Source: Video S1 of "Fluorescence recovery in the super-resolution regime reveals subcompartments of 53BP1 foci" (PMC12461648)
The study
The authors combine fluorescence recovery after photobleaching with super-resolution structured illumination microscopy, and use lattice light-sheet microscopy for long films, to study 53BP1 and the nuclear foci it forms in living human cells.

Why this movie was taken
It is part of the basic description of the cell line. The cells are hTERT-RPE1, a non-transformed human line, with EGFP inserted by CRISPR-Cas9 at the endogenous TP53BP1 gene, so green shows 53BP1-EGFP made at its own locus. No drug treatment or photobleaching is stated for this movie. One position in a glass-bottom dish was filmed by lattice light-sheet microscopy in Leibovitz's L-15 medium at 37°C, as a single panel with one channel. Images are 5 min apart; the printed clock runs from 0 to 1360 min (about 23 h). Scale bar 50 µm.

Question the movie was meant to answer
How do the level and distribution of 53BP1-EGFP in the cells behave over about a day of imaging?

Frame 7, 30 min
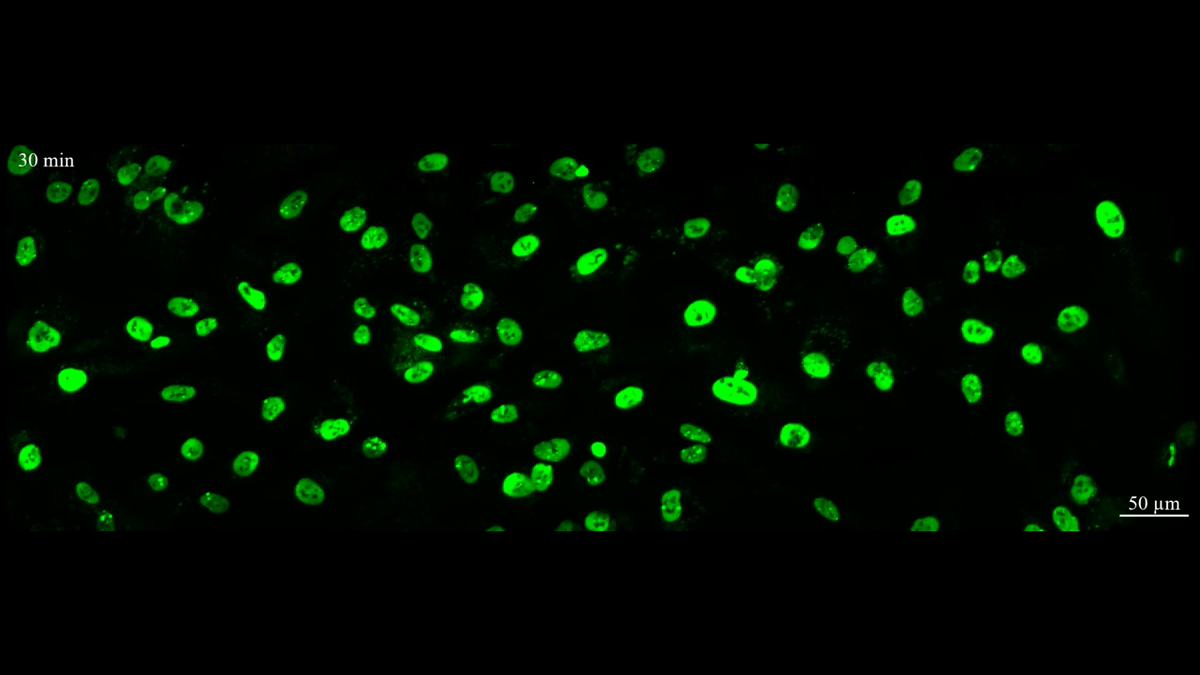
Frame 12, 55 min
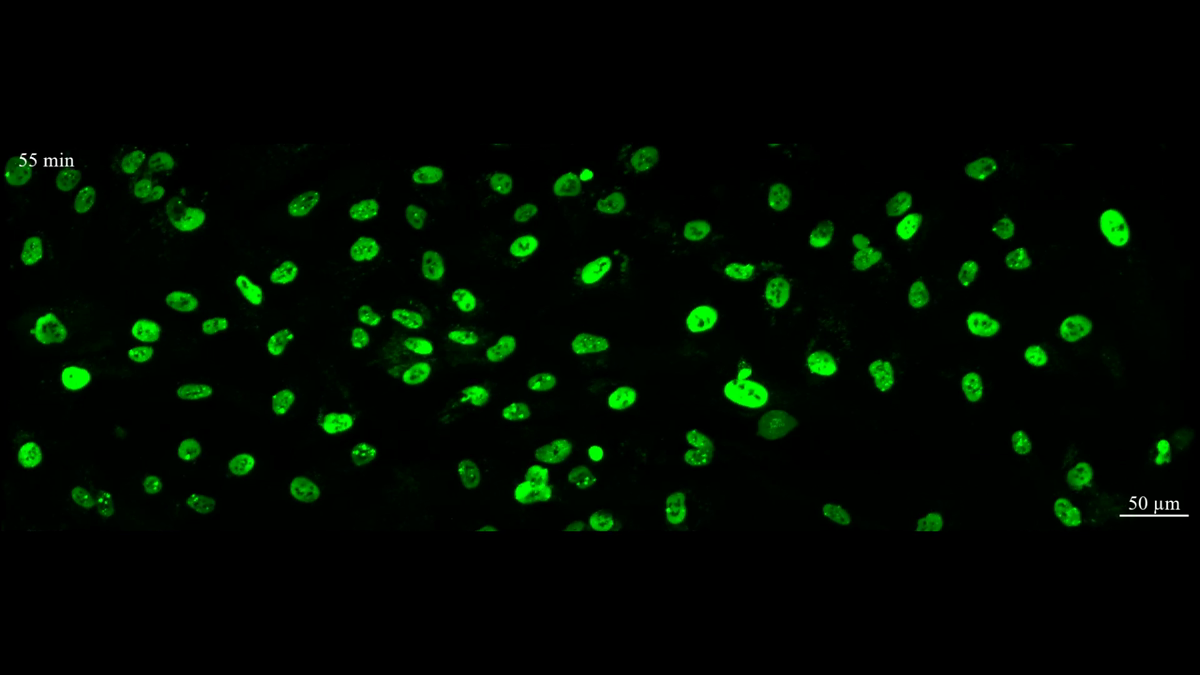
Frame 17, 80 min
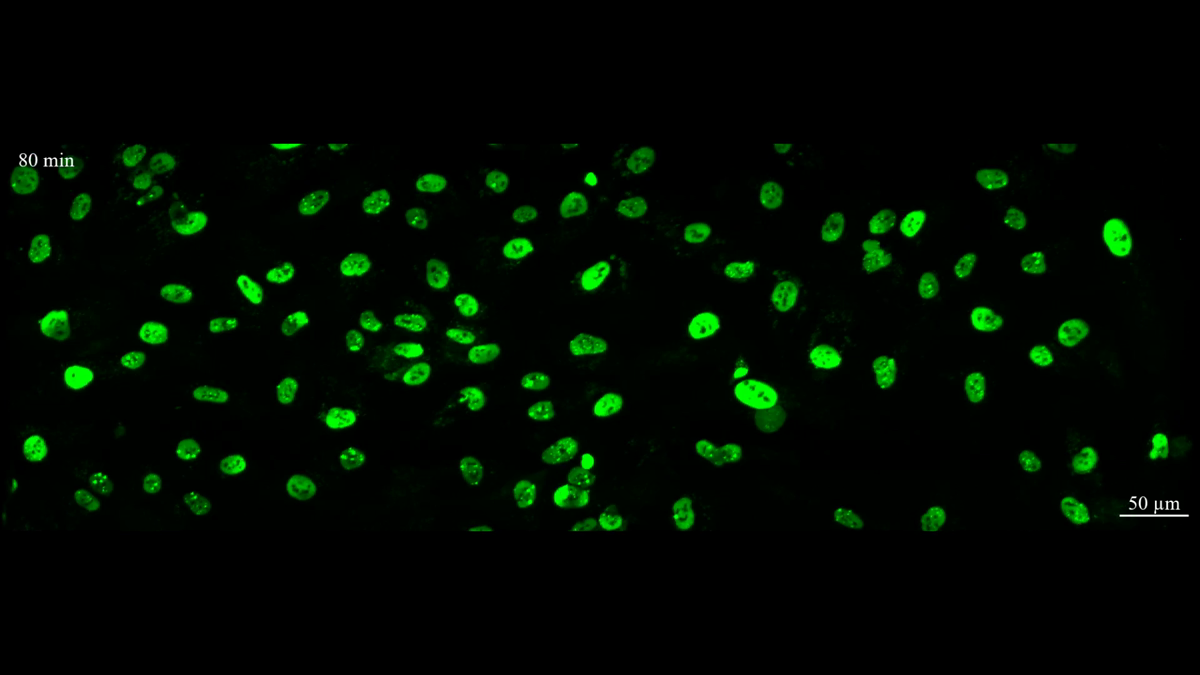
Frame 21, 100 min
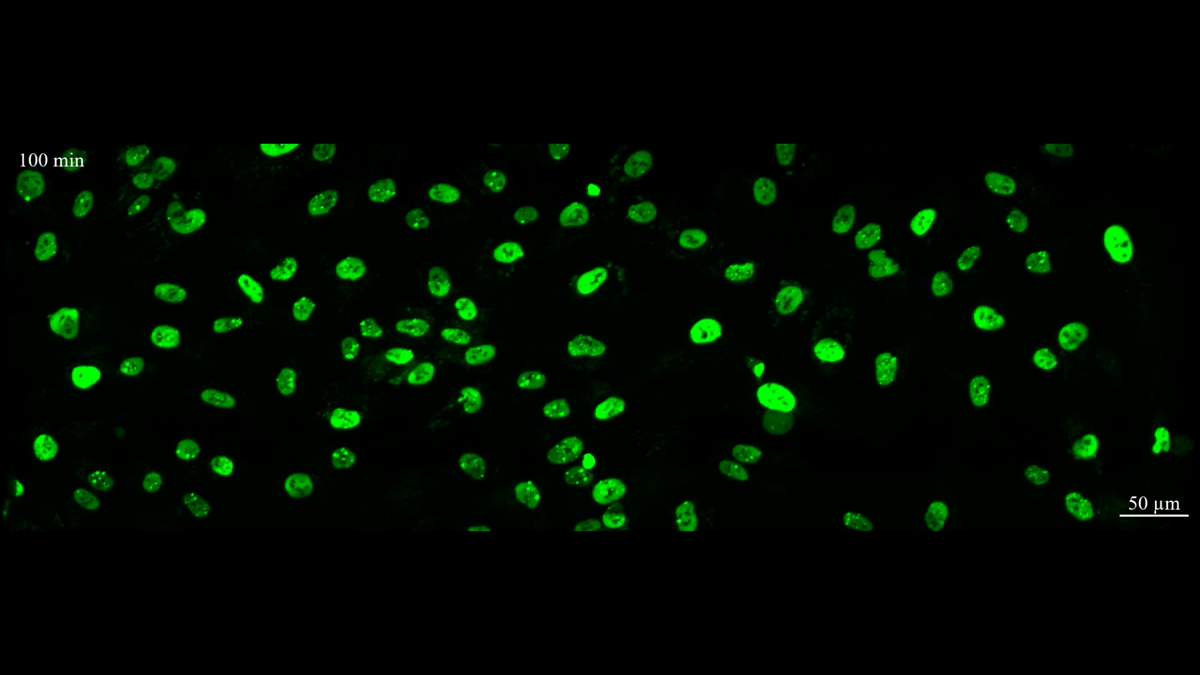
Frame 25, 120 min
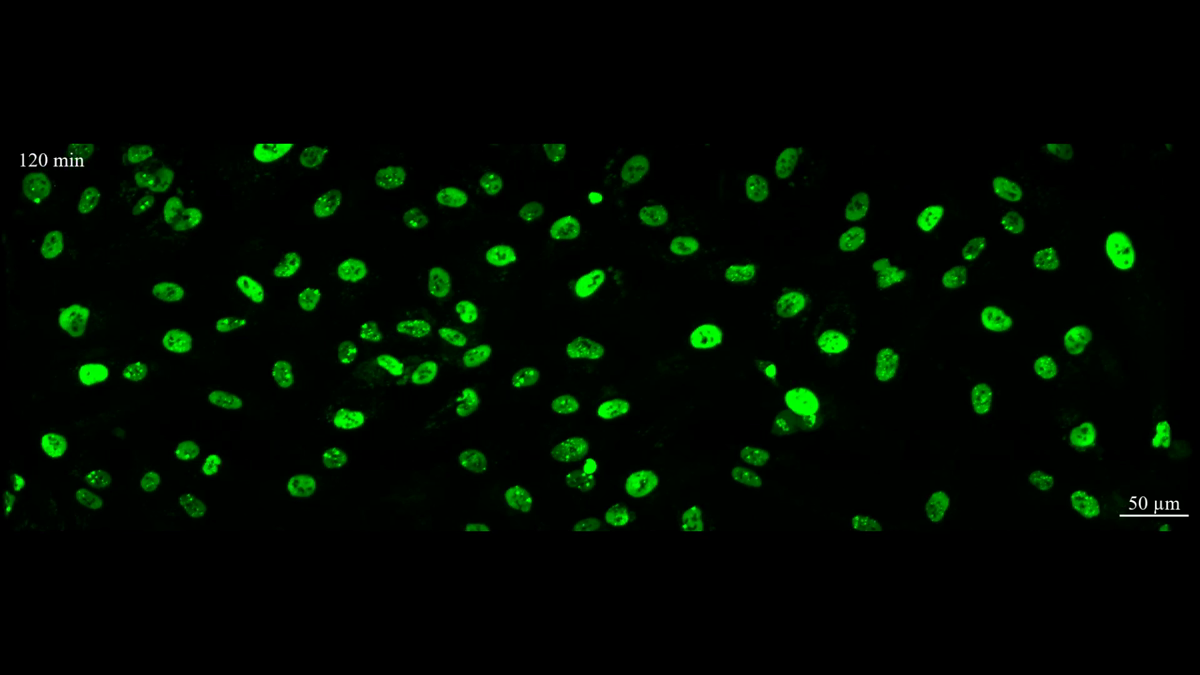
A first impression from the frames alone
The cell whose nuclear envelope probably ruptured at 25-80 min appears to be the cell that later spends two hours in mitosis. The notes treat the leaking lobed nucleus (25-80 min) and the lobed nucleus that contracts at about 340 min and divides only at 470 min as separate cells. Across the contact sheets, one lobed nucleus drifts slowly and steadily rightward from the first position to the second, with no obvious swap. If this is one cell, a reversible loss of nuclear confinement precedes a severe mitotic delay by about 4.5-5 h. Interphase rupture is known to expose chromatin and cause damage in other cells. Either the rupture itself or a pre-existing fault, such as aneuploidy or a previous bad division suggested by the lobing, could produce both events. With one cell, the causal link is inference.

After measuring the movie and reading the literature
One cell: leaky nucleus, then a slow division
In one human cell out of one found, a nucleus that briefly leaked a DNA-repair protein and recovered went on about four and a half hours later to take two hours to divide, while ten other cells in the film took 20 to 60 minutes; one cell cannot show that the leak caused the delay.

What cannot be tested comes first. Whether a nuclear leak slows the next division needs many leaking and non-leaking cells. This film gives one clear leaking cell followed to division, so cause stays untested.

What is seen is solid. The first reader suspected that a leaking nucleus near the left edge and a slowly dividing cell were the same. They are: in every 5 min frame the nucleus moves at most 3.5 px and overlaps itself, with no neighbour close enough for a swap, and the montages carry it to division.

At 25 min a smooth haze appears in the cytoplasm; it peaks at 40-50 min and is gone by 80 min. The nuclear signal falls to 0.48 of its start at 65 min, lower than any of about 79 other nuclei, then partly recovers. A bleb appears with the leak and stays. A rupture that reseals is the natural reading, though saturation makes the size of the loss unreliable and no envelope marker was present. Larger control rises were granular autofluorescence.

The same cell breaks down its envelope at 345 min and furrows at 470 min: 125 min. Ten other divisions took 20-60 min. The authors' own example from this film, Figure S1C, is a different cell taking about 25 min. So the film did not slow all cells.

Several results limit the comparison. Only 3 of the 10 comparison mothers (F, H and K; 25-40 min) were watched for at least 4.5 h beforehand; 7 could have leaked unseen. The comparison set is not a full census. The automated leak search ranked the focal cell low, so faint leaks may be missed. Cell A took 60 min without a visible leak in its short history. The focal daughters did not divide in nearly 15 h, but tracking of control daughters failed, so that means nothing yet.

A long division after a leak could be chance, a shared weakness, stress at the start of imaging, or an effect of the leak. I put the last at about 20%. Escape of 53BP1 after rupture is already known (PMC13618999), as is following blebs to mitosis (PMC13761373); DNA damage can delay anaphase (abstract only). What is left is one timed pairing. The paper's passages and the figures I viewed do not mention it, and Video S2 is too short to repeat it.

Next: NLS and DNA reporters in this line, timing the next mitosis after ruptured and unruptured interphases.

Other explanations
1. Two different nuclei: excluded by tracking, under 1%.
2. Focus, bleaching or autofluorescence artefact for the leak: the two larger control ring rises were granular autofluorescence around other nuclei, unlike the smooth one-cell haze; controls do not share the dip and partial recovery. Under 5%.
3. All mitoses slow in this film: 10 others took 20-60 min and Fig. S1C about 25 min. Rejected as a film-wide effect.
4. Common cause (weak lamina, aneuploidy, replication damage) or stress at the start of imaging, when the leak occurs: not tested; no DNA label and no history before 0 min. About 35%.
5. Chance and selection: n=1. About 45%.
6. Rupture causes the delay: order fits and a damage route is plausible; no second case. About 20%.

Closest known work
Nearest opened: PMC13618999 (keyword passages), review: 53BP1 and other repair factors go to the cytoplasm after rupture, 53BP1 for up to several hours, with DNA damage. Same: the 53BP1 leak, which is therefore known. Differs: the passages returned give no duration for the next mitosis.
PMC13761373 (keyword passages): NLS-GFP tracking of blebs in MEF and HT1080; blebs usually precede rupture, cause repeated ruptures and often persist to mitosis. Same: bleb and rupture followed to mitotic entry. Differs: here one leak was seen, bleb and leak appear together, and the mitosis is timed.
PMC8035210 (keyword passages): tracks fate after bad mitoses, the opposite direction.
Abstracts only: PMC8657813 and PMC12669966 (interphase rupture; genomic instability, or damage independent of rupture), PMC12713331 (DNA damage can delay anaphase), PMC4946878 and PMC10702821 (53BP1 stopwatch).
Left as new: only the timed pairing in one RPE1 cell. Nine searches of open titles and abstracts found no report of mitotic duration after spontaneous rupture; that is not proof of absence.

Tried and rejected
Leak search: the viewed candidates were neighbours, autofluorescent granules, edge or clock-text artefacts, or mitoses; 18 lower-scoring candidates, the focal cell among them, were listed and not all viewed. A notched nucleus near x=184, y=205 has a bright/dim division and faint haze at the start; if it ruptured, it did so before the film, so it is not counted. The smooth-round-cell detector missed many mitoses; the breakdown detector recovered the focal cell and several others but not B, F and H, so the ten comparisons are not a complete census. Partial top-edge divisions could not be timed. Daughters: both focal daughters persist about 14.8 h undivided by eye, but automatic tracking of the control daughters broke or matched ambiguously, so there is no baseline and I make no claim about arrest or the mitotic stopwatch.

